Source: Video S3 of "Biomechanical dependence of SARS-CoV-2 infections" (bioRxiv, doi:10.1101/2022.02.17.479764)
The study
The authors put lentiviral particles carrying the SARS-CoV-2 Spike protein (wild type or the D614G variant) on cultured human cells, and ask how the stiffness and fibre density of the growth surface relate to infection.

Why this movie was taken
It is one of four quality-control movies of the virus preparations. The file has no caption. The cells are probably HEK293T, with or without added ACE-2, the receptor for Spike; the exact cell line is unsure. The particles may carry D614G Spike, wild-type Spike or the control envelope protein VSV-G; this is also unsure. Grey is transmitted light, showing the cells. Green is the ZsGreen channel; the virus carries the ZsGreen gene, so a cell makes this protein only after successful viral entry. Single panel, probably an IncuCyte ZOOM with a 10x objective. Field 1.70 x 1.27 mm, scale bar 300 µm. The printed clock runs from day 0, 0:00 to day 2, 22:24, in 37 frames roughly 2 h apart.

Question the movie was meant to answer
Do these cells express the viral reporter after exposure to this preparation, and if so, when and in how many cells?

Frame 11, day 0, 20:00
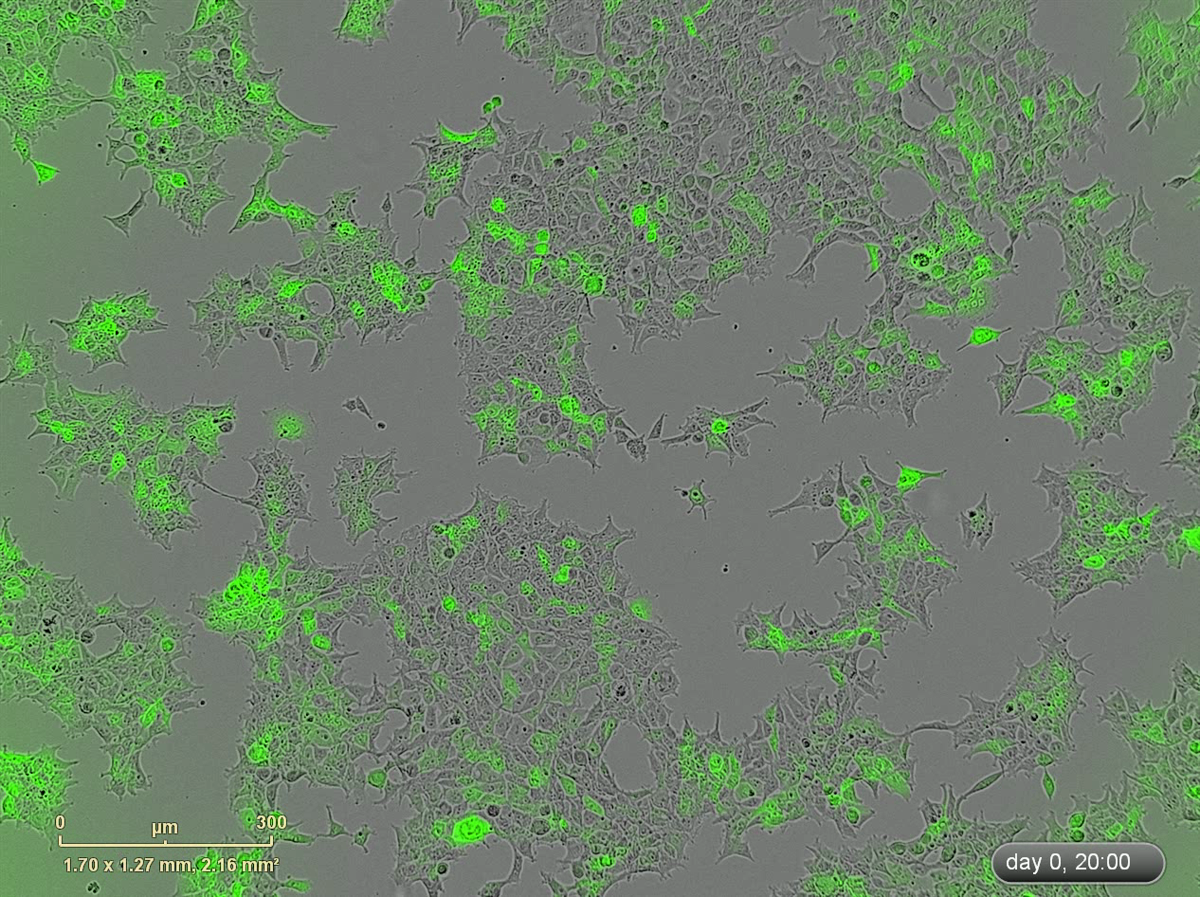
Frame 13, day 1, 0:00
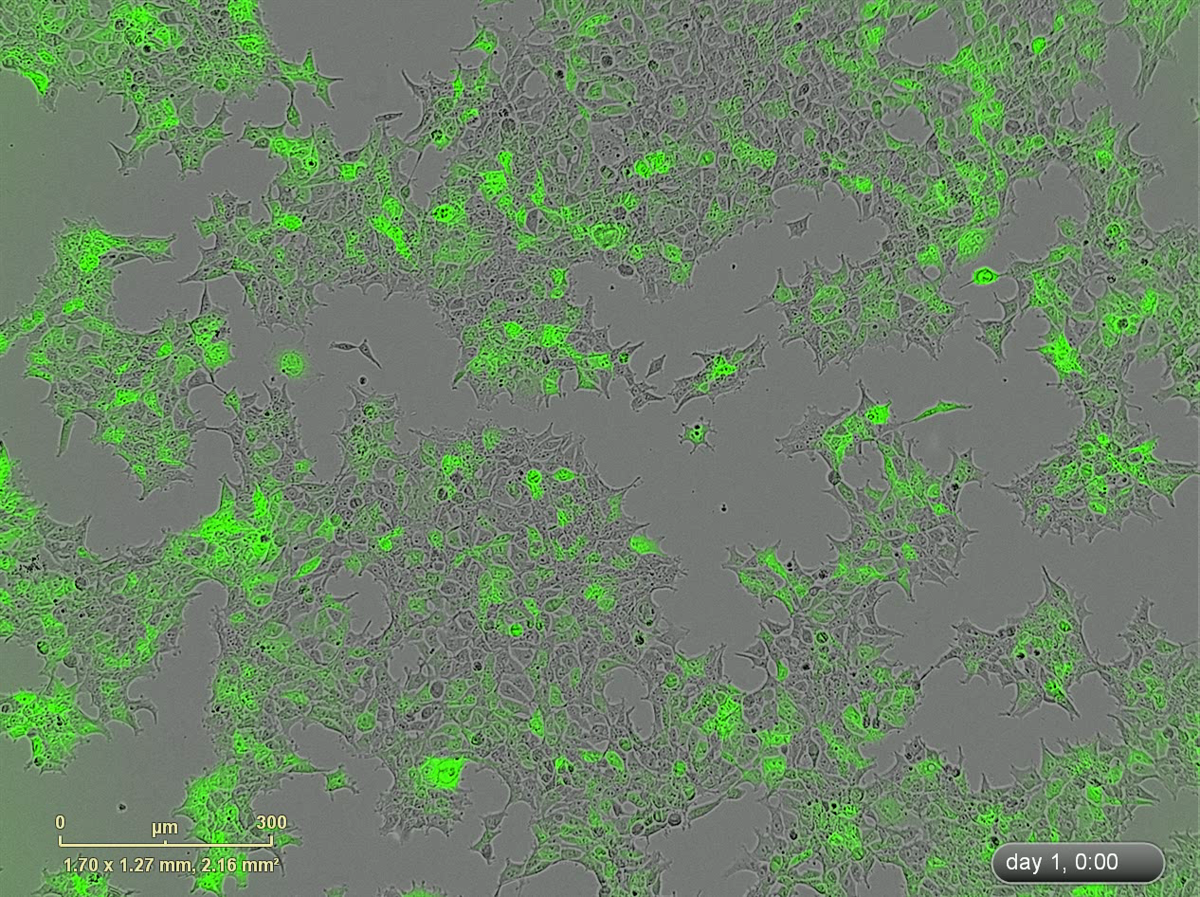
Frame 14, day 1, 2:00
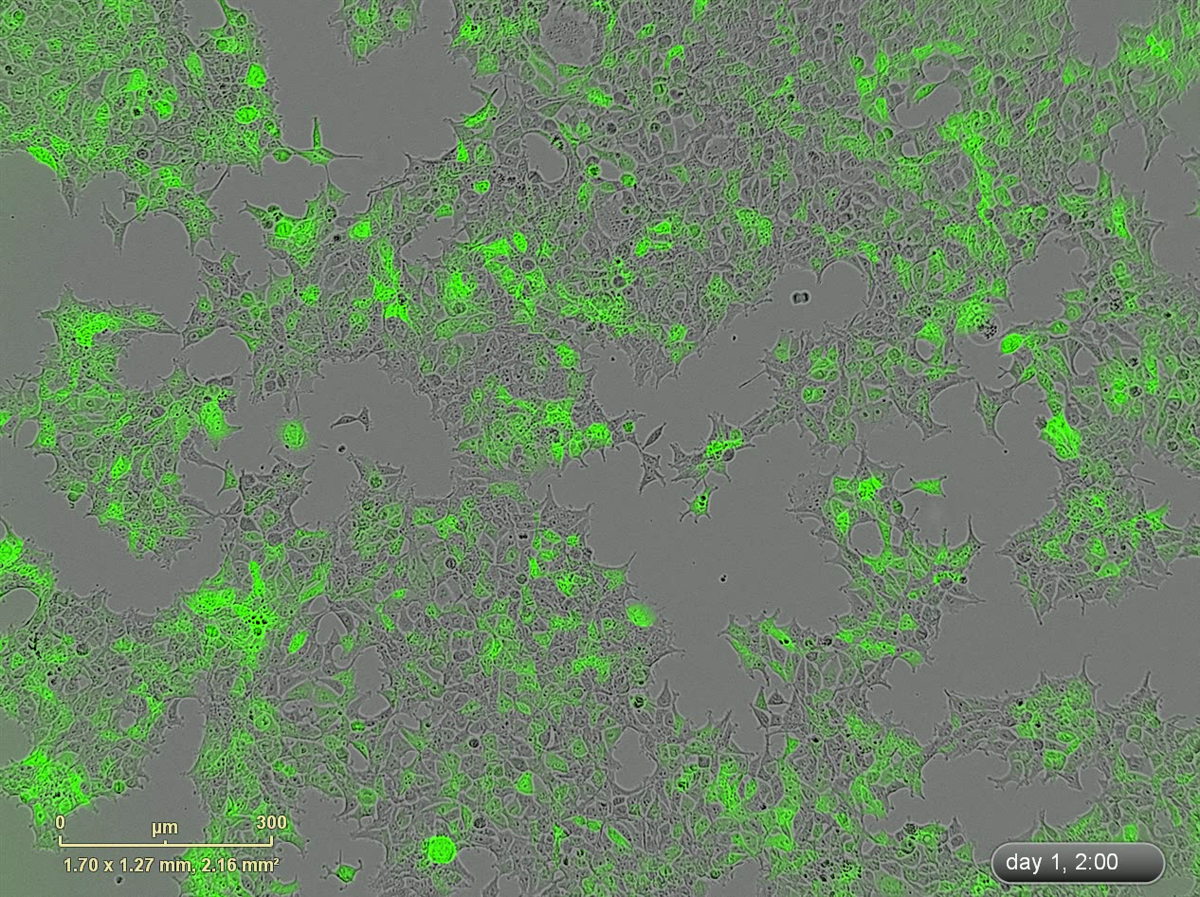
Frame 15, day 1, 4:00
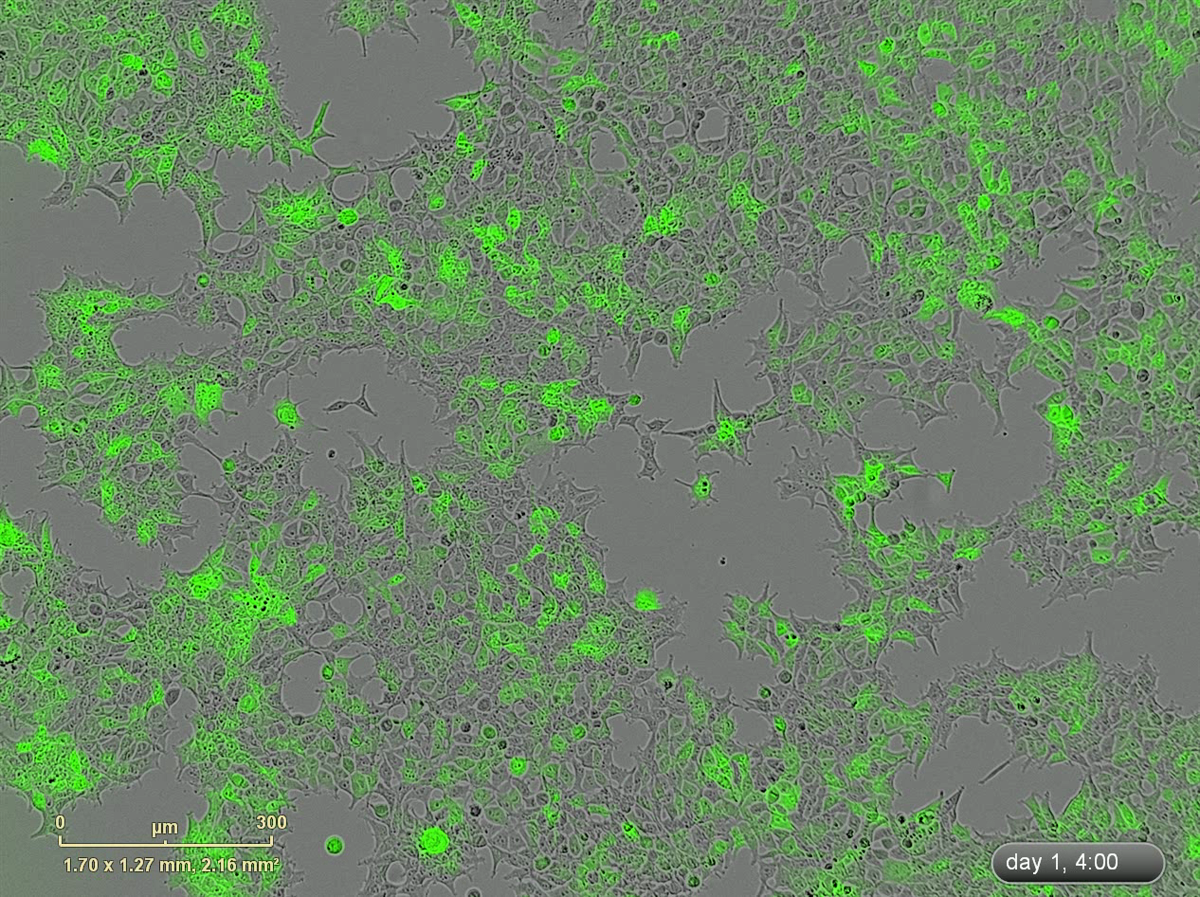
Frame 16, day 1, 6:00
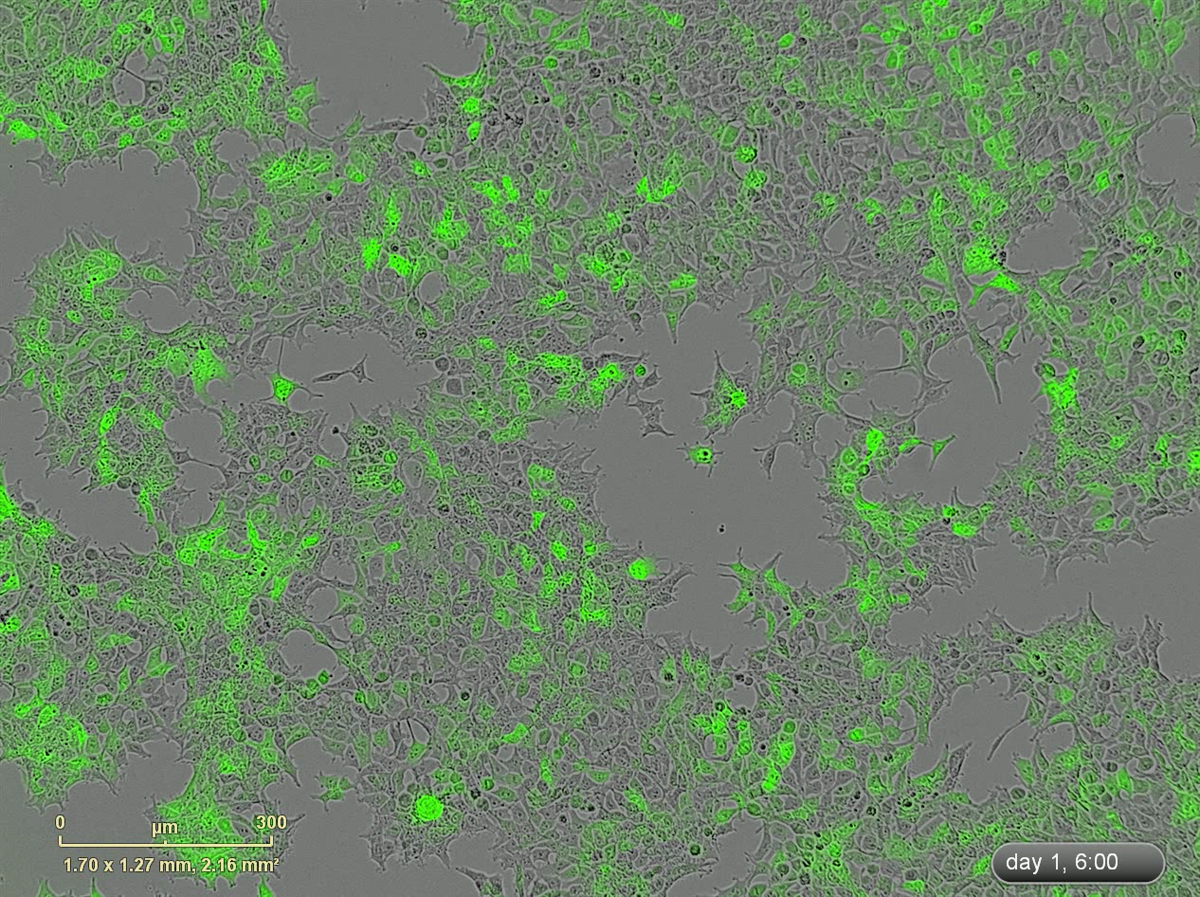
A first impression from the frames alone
Scattered ZsGreen-positive cells reorganise into coherent bright clusters and cords, separated by coherent dark territories. The frames show a salt-and-pepper pattern on day 0 and early day 1. By late day 2 there are dense bright clusters linked by cords, with broad, flat, dark areas between them. Expansion of families that inherited integrated vector is the simplest inference. It does not by itself explain why positive areas look densely packed and dark areas thinly spread. Other candidates are sorting or contraction of positive cells into aggregates, residual Spike-ACE-2 adhesion, a density effect on the promoter, or thicker cells simply looking brighter.

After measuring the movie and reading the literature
Virus-marked areas slowly contract as patches coarsen
In one movie, the areas of a crowded cell sheet richest in glowing, virus-marked cells contracted by about an eighth over the last day while the dark areas stretched, but a second heavily infected movie did not do this, and most of the widening of the glowing patches had some other, unidentified cause.

What could not be tested comes first. This is one field, with no nuclear label, second colour or thickness reference, so the cause of the rearrangement stays open.

The rearrangement itself is real. Scattered green cells on day 1 give way to clusters, bands and dark territories by late day 2. Patch half-width stays near 23 um until about frame 22, then climbs to 40 um. Contrast at tissue scale dips while the sheet closes, then rises; fine-scale contrast does not. The pattern also becomes fixed in place.

I followed the grain of the sheet over the last 24 h. The greenest fifth contracted in 12 of 12 intervals, by 12-14% in total, while the least green fifth spread by 8-10%. Shifted green maps did not match this, a synthetic contraction was recovered, and reversing time reversed the sign. Against this, it is absent or opposite before frame 24, point-by-point correlations are small and image matching was poor.

Contraction is not the main source of patch width: the flow alone adds about 1.5 of 14 um. It reproduces most of the contrast rise here, yet in S1 contrast rises almost as much without any such flow. Brightening, division and overlap of positive cells are candidates for the rest, and this movie cannot separate them.

S1, the only other heavily infected movie, shows no green-linked contraction, though its cells look different and move less. S4, almost without reporter, forms similar dense zones, flat zones and round gaps. Piling-up of a crowded sheet, with green marking the thick places, is thus a serious rival. Some measurements favour it: early fine texture weakly predicts later green, and hardly the reverse, and finer areas also converge slightly. When both are fitted together, green predicts convergence and texture does not, but texture is a poor stand-in for cell density.

Spike-ACE-2 adhesion is unlikely because the delivered genome carries only ZsGreen. The apparent fading of dark areas was a selection effect.

The parts of the paper read, and Figures 1 and 4, do not report this. The nearest known result is HEK293-derived cells sorting by engineered cadherins; contracting muscle-cell sheets are a mechanical parallel. What remains new is small: contraction graded by reporter signal, in one of two heavily infected fields. A two-colour mix with nuclear tracking at matched density would decide its cause.

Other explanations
B. Crowded HEK-type sheets pile up wherever they are dense, and green only marks thick places: 33%. For: S4, almost without reporter and with similar-looking cells, has dense fine zones, flat zones and round gaps, the same final gap fraction (0.016) and a weak trend to converge where texture is fine (p 0.24). In the main movie finer texture also converges slightly (-0.0057 per 2 h, null SD 0.0033); early fineness weakly predicts later green (partial r 0.07-0.15) while early green hardly predicts later fineness (-0.03 to 0.10); contrast texture correlates with green at 0.5-0.7, though the overlay may contaminate this. Against: jointly, green predicts convergence (0 of 500 shifted maps, few of them independent) and fineness does not (p 0.61); S4's flow is less repeatable (split-half r 0.12 against 0.49), but 14% of S4's vectors were missing. Fineness is a poor density proxy.
A. Clonal growth alone, no contraction: 10%. Against: checks. Its predicted patch size was not simulated.
C. Spike-ACE-2 adhesion or fusion: 3%. The packaged genome carries only ZsGreen. Carried-over particle protein is untested.
D. Display, focus, saturation, drift or tracking artefact: 4%. Against: registration, synthetic control, time reversal. For: low matching peaks.
E. Density effect on the promoter, or reporter loss in dark areas: per-cell expression is untested; the apparent loss is mostly selection.

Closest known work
Nearest: PMC4746622 (opened by passages). T-REx-293 cells engineered with inducible E- or P-cadherin sort into large two-dimensional patches in 24-48 h; un-induced mixes, and mixes differing only by dye, stay random. Same: HEK293-derived cells, segregation in a sheet over a similar time. Different: adhesion was engineered; here only a reporter is delivered, and its dye controls argue that marking alone does not cause sorting.
PMC10008632 (opened by passages): smooth-muscle sheets at high density open holes and contract into clusters, modelled as active dewetting. Same: density, holes, contraction. Different: cell type, far stronger retraction, no infected/uninfected comparison.
PMC7291041 (opened by passages): same ZsGreen backbone; VSV-G particles infect 293T with and without ACE-2, with titres about 100 times those of Spike. No patch dynamics in the passages read.
What is left as new: contraction graded by reporter signal in one transduced sheet, cause unknown. Search hits read as abstracts only did not report it; this is not proof of absence.

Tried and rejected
Loss of green from dark territories: mainly selection. Green predicting later fineness: near zero in the main movie (-0.03 to 0.10), negative in S1 for frames 24-36 and 28-36 (-0.28, -0.25). Share of green in the brightest quarter: no late rise beyond 0.54-0.59. Contraction from the start: absent or opposite before frame 24, the opposite sign fitting closure of empty gaps. Flow as the cause of patch widening: explains about 1.5 of 14 um. Differential growth from observed/advected ratios: inconclusive. The first velocimetry run stopped after frame 33 and was replaced. Not run: nuclear tracking, clonal simulation, manual cell counts.

